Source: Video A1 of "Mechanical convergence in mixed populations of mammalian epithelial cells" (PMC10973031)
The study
The authors measure forces in monolayers of MDCK (dog kidney epithelial) cells made of one cell type or a 1:1 mixture of two, to ask how different cell types affect each other's mechanics. Bead displacements in a soft gel give the traction on the substrate, and Bayesian inversion stress microscopy computes the stress within the monolayer from it.

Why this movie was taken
It belongs to the experiments on wild-type cells and cells induced with doxycycline to express oncogenic RasV12, on collagen-coated 3 kPa silicone gel. The three panels (a, b, c) are separate monolayers, probably wild-type alone, the mixture and RasV12 alone; no label in the frames gives the order, so it is unsure. Cells themselves are not shown. Background colour is isotropic stress (Pa.µm): red positive, tension; blue negative, compression; scale -2 to 2 x 10^4. The small crossed lines probably show the local stress axes and magnitudes, red for tension and blue for compression. The clock runs from 06:00 to 10:00 (hours after RasV12 induction), one frame per 10 min. Scale bar 100 µm.

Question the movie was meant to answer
How is stress distributed in each type of monolayer, and does it change over time?

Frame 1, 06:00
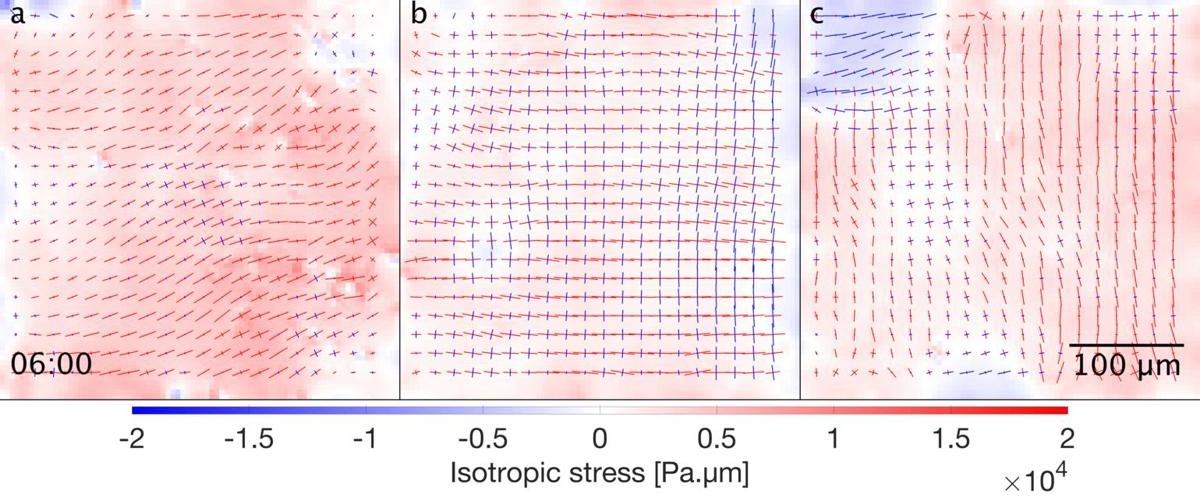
Each panel is a sheet of MDCK kidney epithelial cells. In such sheets, actomyosin pulls on E-cadherin junctions between neighbours and on integrin adhesions to the collagen-coated gel. Any pull the gel does not balance locally passes from cell to cell, so tension or compression can extend across many cells. Oncogenic RasV12 can change both adhesion and contractility: in MCF10A breast epithelium, inducing it lowered traction over about the first 8 hours, with recovery by 24 hours (PMC8514103). The experiment asks whether RasV12 cells, alone or mixed with wild-type, change how the sheet carries load. Stress here is inferred from gel traction, and individual cells cannot be seen.

Six hours after induction, all three sheets already bear organised stress. Sheet a is under the most tension, about 2.9 kPa·µm on average, pulled along a shared oblique axis, with small near-neutral or compressed pockets. Sheet b is only weakly tensile, about 0.8 kPa·µm: its cells are pulled along one axis and compressed across it, and the tension outweighs a compression that partly cancels it. Sheet c, about 1.3 kPa·µm, is pulled roughly at right angles to b, but has a compressed corner, a near-neutral pocket left of centre and a small compressed patch at its lower edge, perhaps where cells are crowding. With one field each and the panel order unsure, these differences cannot yet be assigned to genotype.

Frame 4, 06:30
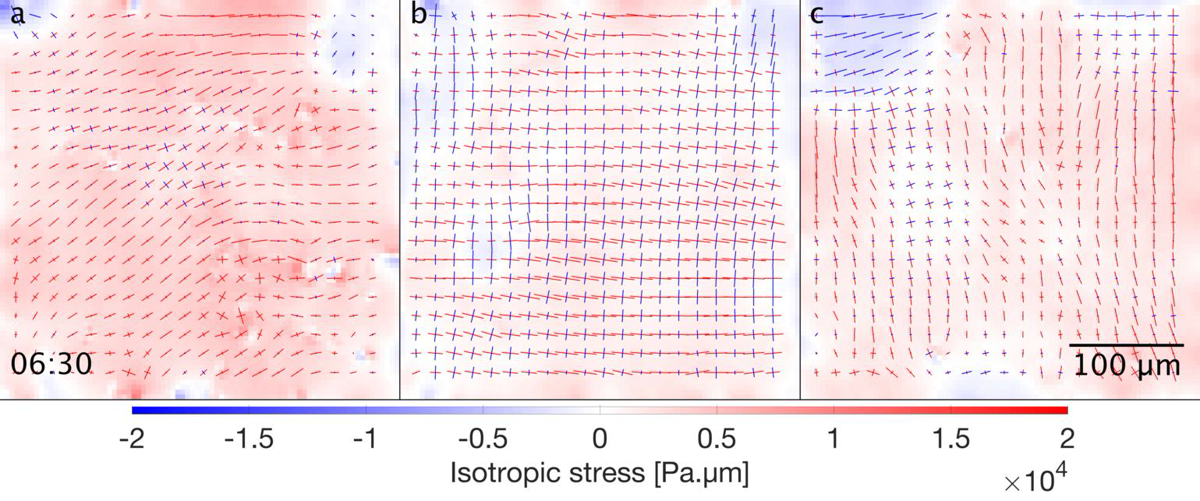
Sheet a redistributes its load within tens of minutes, while b and c largely keep their stress patterns. In a, cells along the left side, nearly unloaded at 06:00, are under tension by 06:10. Tension low in the sheet rises and then eases, and the upper edge, which had partly unloaded, is reloaded by 06:30. The oblique axis survives over the left half but not everywhere: cells right of centre turn to a different axis, and some lower cells are pulled along both axes. The upper right pocket, almost neutral at 06:00, is compressed by 06:10 and strongest around 06:20.

Such speed better fits actomyosin contraction and adhesion turnover, or small cell movements, than new gene expression. Field-wide swings in a could also partly reflect drift or edge errors in the stress inversion.

In b, compression builds along the upper left margin as tension lower on that side eases, but its crossed tension and compression hold. Sheet c keeps its compressed corner, so that domain outlasts rapid fluctuations, while tension on its right side eases slightly.

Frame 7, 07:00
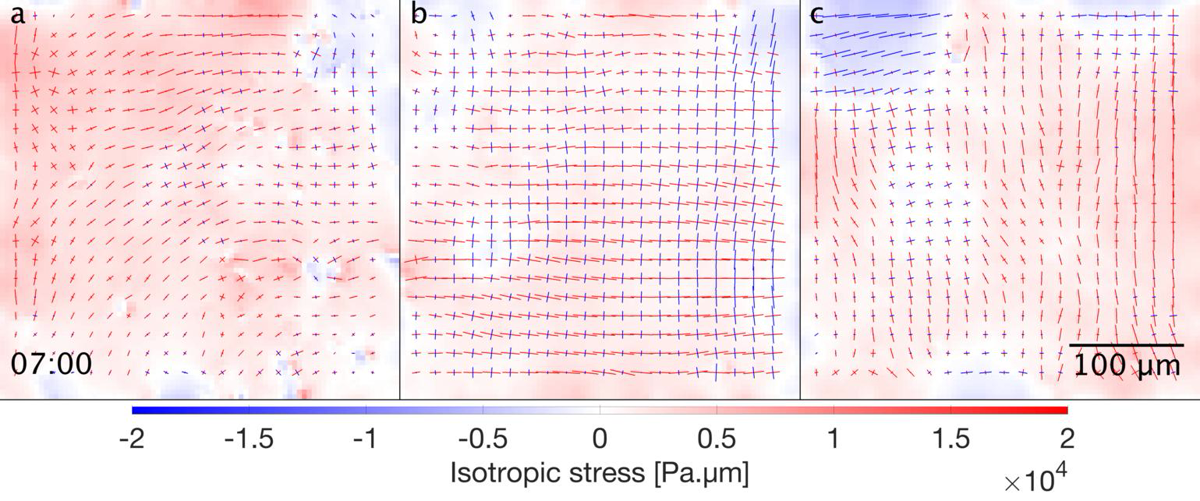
Sheet a keeps redistributing its load, now toward its upper left, while total tension falls as the lower half unloads. Upper left cells that carried little load at 06:30 come under stronger tension, and the pull along much of the left margin runs parallel to that margin from 06:40. Across the right half, tension fades and compression appears at right angles to what remains, so the isotropic stress nears zero there. A tense band below the middle, present since 06:00, has lost much of its load by 07:00. Losing a long-held load within ten minutes suggests falling contractility or a loosened grip on the gel, rather than the end of a brief pulse. The upper right compressed pocket peaks around 06:40, then weakens without disappearing.

In b, the upper left compression noted earlier was transient: it drops by 06:40, and cells just below it come under mostly one-axis tension. The rest of b holds its crossed stresses. Sheet c keeps its compressed corner and tense right side, while tension in its lower left dips at 06:50 and partly recovers. Its large domains thus outlast local fluctuations.

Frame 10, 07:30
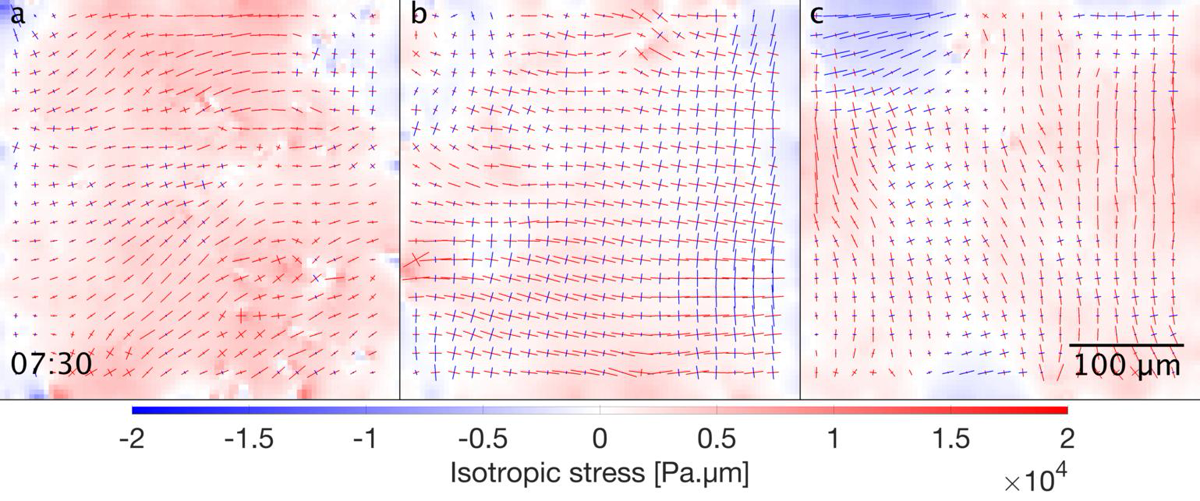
Sheet a's cells unload almost everywhere and then reload within twenty minutes. Tension on the upper left, still high at 07:10, has collapsed by 07:20, when the sheet's average falls from about 2.1 to 1.2 kPa·µm and much of the left half is nearly unloaded. By 07:30 the average is back near 2.3, but the load has moved: the upper middle is tense, lower cells regain an oblique pull, some at lower right are pulled along both axes, and the far upper left corner turns compressive. The upper right compressed pocket strengthens at 07:20, then weakens again, so it fluctuates in place. Contractile pulses or changing grip on the gel could drive this, though so wide a swing in one frame may partly come from the inversion.

In b, the upper left compression returns briefly at 07:20, while tension lower on the left side falls too and a small domain just inside it turns compressed. By 07:30 all three have reversed: the tense spot on the left margin, present since the start, is at its strongest and a new one appears at the top. Cells beyond the field could be pushing on this side intermittently, but edge error could also shift it as a whole. Sheet c barely changes, its compressed corner and tense right side having lasted 90 minutes.

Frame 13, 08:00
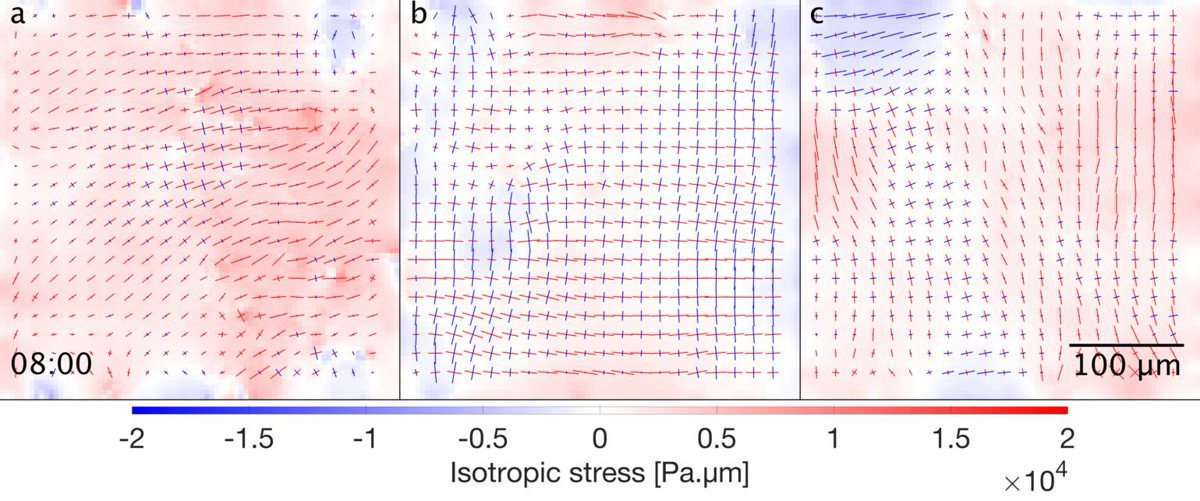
Sheet a moves its load from the upper middle to the right half. Its upper-middle tension has faded by 07:40, and strong tension at the lower edge, with some cells pulled along both axes, peaks at 07:50 and halves by 08:00. That again looks like a contractile pulse or change of grip. The left side unloads at 07:50 and regains mild tension ten minutes later. Two features last longer: the compressed pocket near the upper right, and a group of cells above the centre whose oblique tension is increasingly crossed by compression. These cells stay sheared although their average stress is modest.

In b, net tension falls from about 0.7 to 0.2 kPa·µm. The tensile spot on the left margin weakens, and the small domain just inside that side, near neutral since the start, becomes clearly compressed, perhaps from local crowding or converging cells. At 07:50 compression along a broad strip of the right half strengthens abruptly, then eases by 08:00; so sudden a change in a whole strip may be a response to load at the edge or an inversion error. The crossed stresses keep their axes but their tension is lower. Sheet c keeps its domains, with its corner somewhat less compressed than at 07:30.

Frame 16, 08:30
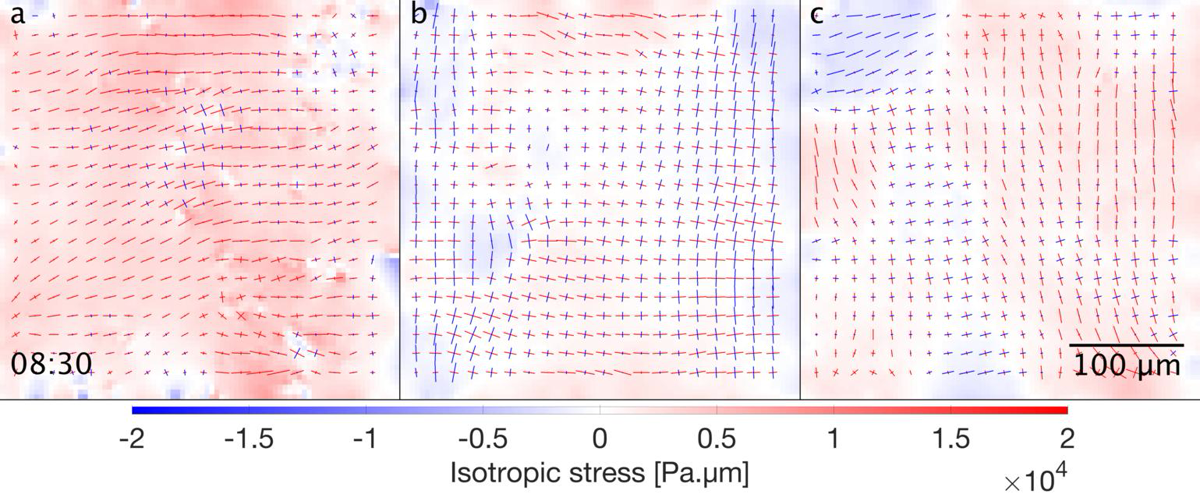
Sheet a's cells keep passing load around, and the upper right half goes through a full unload and reload. By 08:10 tension there has collapsed and the nearby compressed pocket has spread, while lower right cells carry a strong, mostly one-axis pull. By 08:20 tension is back along the right margin, with many cells pulled along both axes. By 08:30 that has become a one-axis pull across the sheet, tension has risen at the upper middle, and the compressed pocket has nearly gone. Contractile pulses or changing grip could do this, though inversion error may add to such wide swings. The sheared group above the centre weakens at 08:10 but recovers, so it outlasts them.

In b, the crossed stresses keep their axes but weaken, especially right of centre. Tension falls more than the compression across it, so by 08:30 the two nearly cancel and the sheet's average is close to zero. The compressed domain inside the left side remains, and upper left compression lasts through all three frames.

Sheet c now relaxes modestly without reorganising: its compressed corner and right-side tension both weaken in place, perhaps as contractility falls or cells rearrange.

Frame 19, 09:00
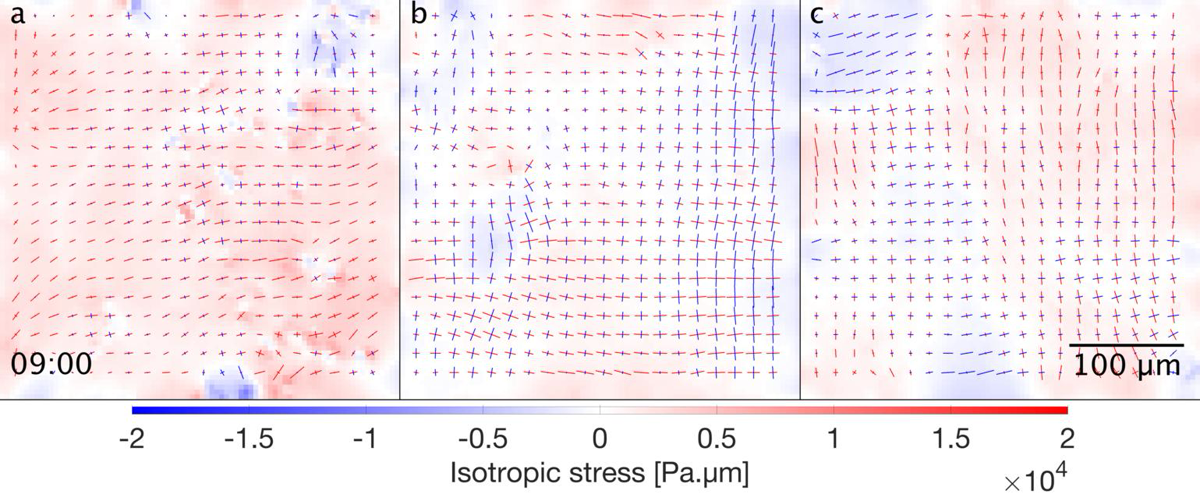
Sheet a's cells go through another pulse and end at a milder, more even tension. By 08:40 tension has left the upper middle and gathered at lower right, where some cells near the margin are pulled along both axes. That load has mostly eased by 08:50, while the left half and the sheared group above the centre are strongly loaded. By 09:00 these weaken too, and a small compressed patch returns at the lower edge. The upper right compressed pocket, nearly gone at 08:30, is back by 08:40 and stays, so that site probably keeps a local cause, such as crowding, that larger swings can mask.

In b, the left side again changes as one: upper left compression lifts at 08:40, when the inner domain also nearly neutralises, then both return at 08:50. The upper left fades again by 09:00, while the inner domain persists with oblique compression beside it and a small tensile spot above. The crossed tension weakens further.

Sheet c keeps its compressed corner, but its lower right cells lose net tension by 09:00 as compression crosses their pull, the compressed patch at the lower edge strengthens, and the once-neutral pocket left of centre turns slightly compressive. The relaxation there thus becomes a broader loss of tension.

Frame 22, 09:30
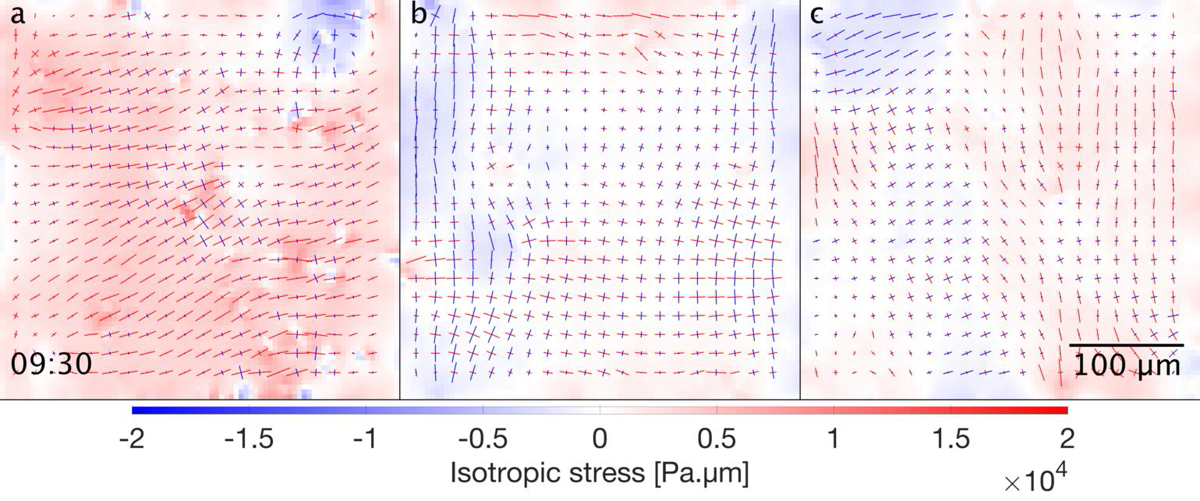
Sheet a's cells reload strongly, so the mild tension at 09:00 was a lull. By 09:10 the left half is under high tension, with some lower cells pulled along both axes, while compression crosses the pull on the right and lowers the average there. The load then spreads, and by 09:30 most cells share an oblique pull again. Near the centre, cells around a small, lasting tense spot become strongly sheared, and the upper right compressed pocket deepens. A rise within ten minutes probably reflects contractility or changed grip on the gel, though inversion error may contribute.

In b, compression no longer just flickers at the upper left: it grows at 09:10, extends down the left margin by 09:20 and holds, mostly parallel to that margin, perhaps through crowding or movement beyond the field. Compression along the right margin eases at 09:20 but is partly back by 09:30, so only the left-side change lasts.

Sheet c reaches its lowest average tension, about 0.3 kPa·µm at 09:10 and 09:20. Its corner is more compressed again, compression spreads through the pocket left of centre and much of the lower left falls to near zero, while tension on the right, most clearly at mid-height, fades until 09:20 and then partly returns.

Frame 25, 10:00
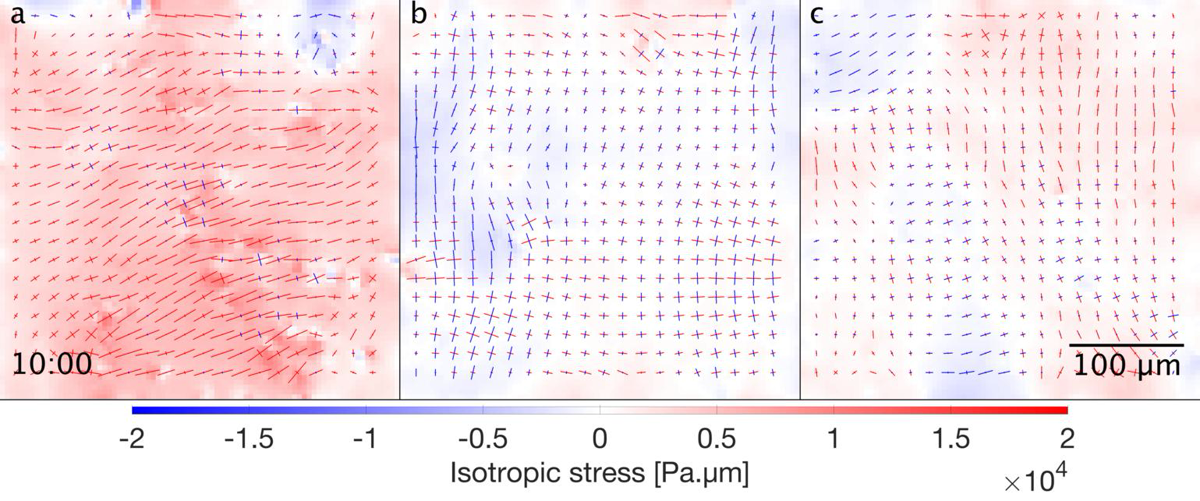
Sheet a's cells unload and then reload to a stronger, wider tension than at 09:30. By 09:40 the lower-left pull has weakened and turned, while compression crosses the pull around the centre. By 09:50 the lower half is tense again, with lower-left cells pulled along both axes, and by 10:00 an oblique pull spans most of the sheet, whose average, about 3.5 kPa·µm, is the highest of the four hours. Its return along a similar axis suggests that contractility or grip fluctuates on a more lasting tissue organisation, though inversion error may add to the swings. The upper right compressed pocket survives.

In b, left-side compression and the inner compressed domain hold. At 09:40 weak compression also spreads across much of the upper half, then largely recedes. The crossed tension keeps shrinking, so outside the left side most of b is now lightly stressed rather than strongly sheared.

Sheet c's compressed corner weakens by 09:40 but persists, while upper-right tension rebounds and then partly eases, so its relaxation is not steady. After four hours, a fluctuates most, but the uncertain panel order still prevents linking this to RasV12.

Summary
In an MDCK sheet, actomyosin pulls on cell junctions and on adhesions to the gel. Whatever the gel does not balance locally is carried from cell to cell as tension or compression. All three sheets bore organised stress at 06:00 but handled it differently.

Sheet a stayed mostly tensile, yet its load shifted from frame to frame. Its average fell to about 1.2 kPa·µm at 07:20, lulled again near 09:00 and reached about 3.5 at 10:00, while its average pull kept an oblique axis.

Sheet b held tension crossed by weaker compression. Tension declined more, most steeply from about 08:00, so its average went from about 0.8 kPa·µm to slightly below zero; compression settled along the left side after 09:10.

Sheet c kept a compressed corner beside a tensile region. Its average fell from about 1.3 to 0.3 kPa·µm by 09:10, with a partial rebound of upper-right tension at 09:40.

Changing contractility, grip on the gel and cell movement could all contribute; none was seen directly.

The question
The movie answers the question partly. Stress is uneven in every sheet and changes over time. Sheet a is mainly tensile with small compressed pockets, and fluctuates most (compare 07:10, 07:20, 09:00 and 10:00). Sheet b is weakly tensile and strongly sheared at 06:00, then loses most of that shear and gains left-side compression by 10:00. Sheet c is divided into compressed and tensile domains that fade slowly (06:00, 08:00, 10:00).

The movie cannot say which pattern belongs to wild-type, mixed or RasV12 cells, because the panel order is unsure and there is one field of each. It starts six hours after induction, so it also lacks an uninduced baseline.

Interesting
1. Stress memory differs. Most departures from a's average map do not survive even to the next frame (correlation about 0.24 after 10 minutes, against about 0.65 in b and c), although a lasting pattern lies beneath them. The difference is clear here, but its cause is not: contractile pulsing faster than the 10-minute sampling, adhesion turnover and measurement or inversion error are all possible. Film faster, over many fields, with cell-free gel as a noise control and low-dose blebbistatin to reduce contractility.

2. Compressed pockets persist locally. Sheet a's upper-right pocket fades near 08:30 but returns, and b's inner domain, a near-neutral spot from 06:00, is clearly compressed from 08:00, apart from a dip at 08:40. Crowding could hold them there; this is a guess. Compression need not mark cells about to leave: in mixed wild-type and E-cadherin-knockout MDCK sheets, eliminated cells were under tension beforehand (PMC12133594). Image nuclei and junctions alongside stress, and track density and extrusion.

3. Directional stress declines in b and c, as b's tension and c's right-side pull shorten by 10:00. I am fairly sure of the decline, less sure that it is tissue relaxation. In MCF10A, RasV12 lowers traction over the first 8 hours (PMC8514103), but slow drift of the bead reference could look similar, and a does not decline. Edge features are least safe: in another stress-inference method, error from unseen neighbours filled a band about 20% of the field edge wide (PMC3585344), which would include a's upper-right pocket, c's corner and b's left margin. Repeat the inversion on larger or shifted windows, and compare stress axes with cell shape and myosin alignment.

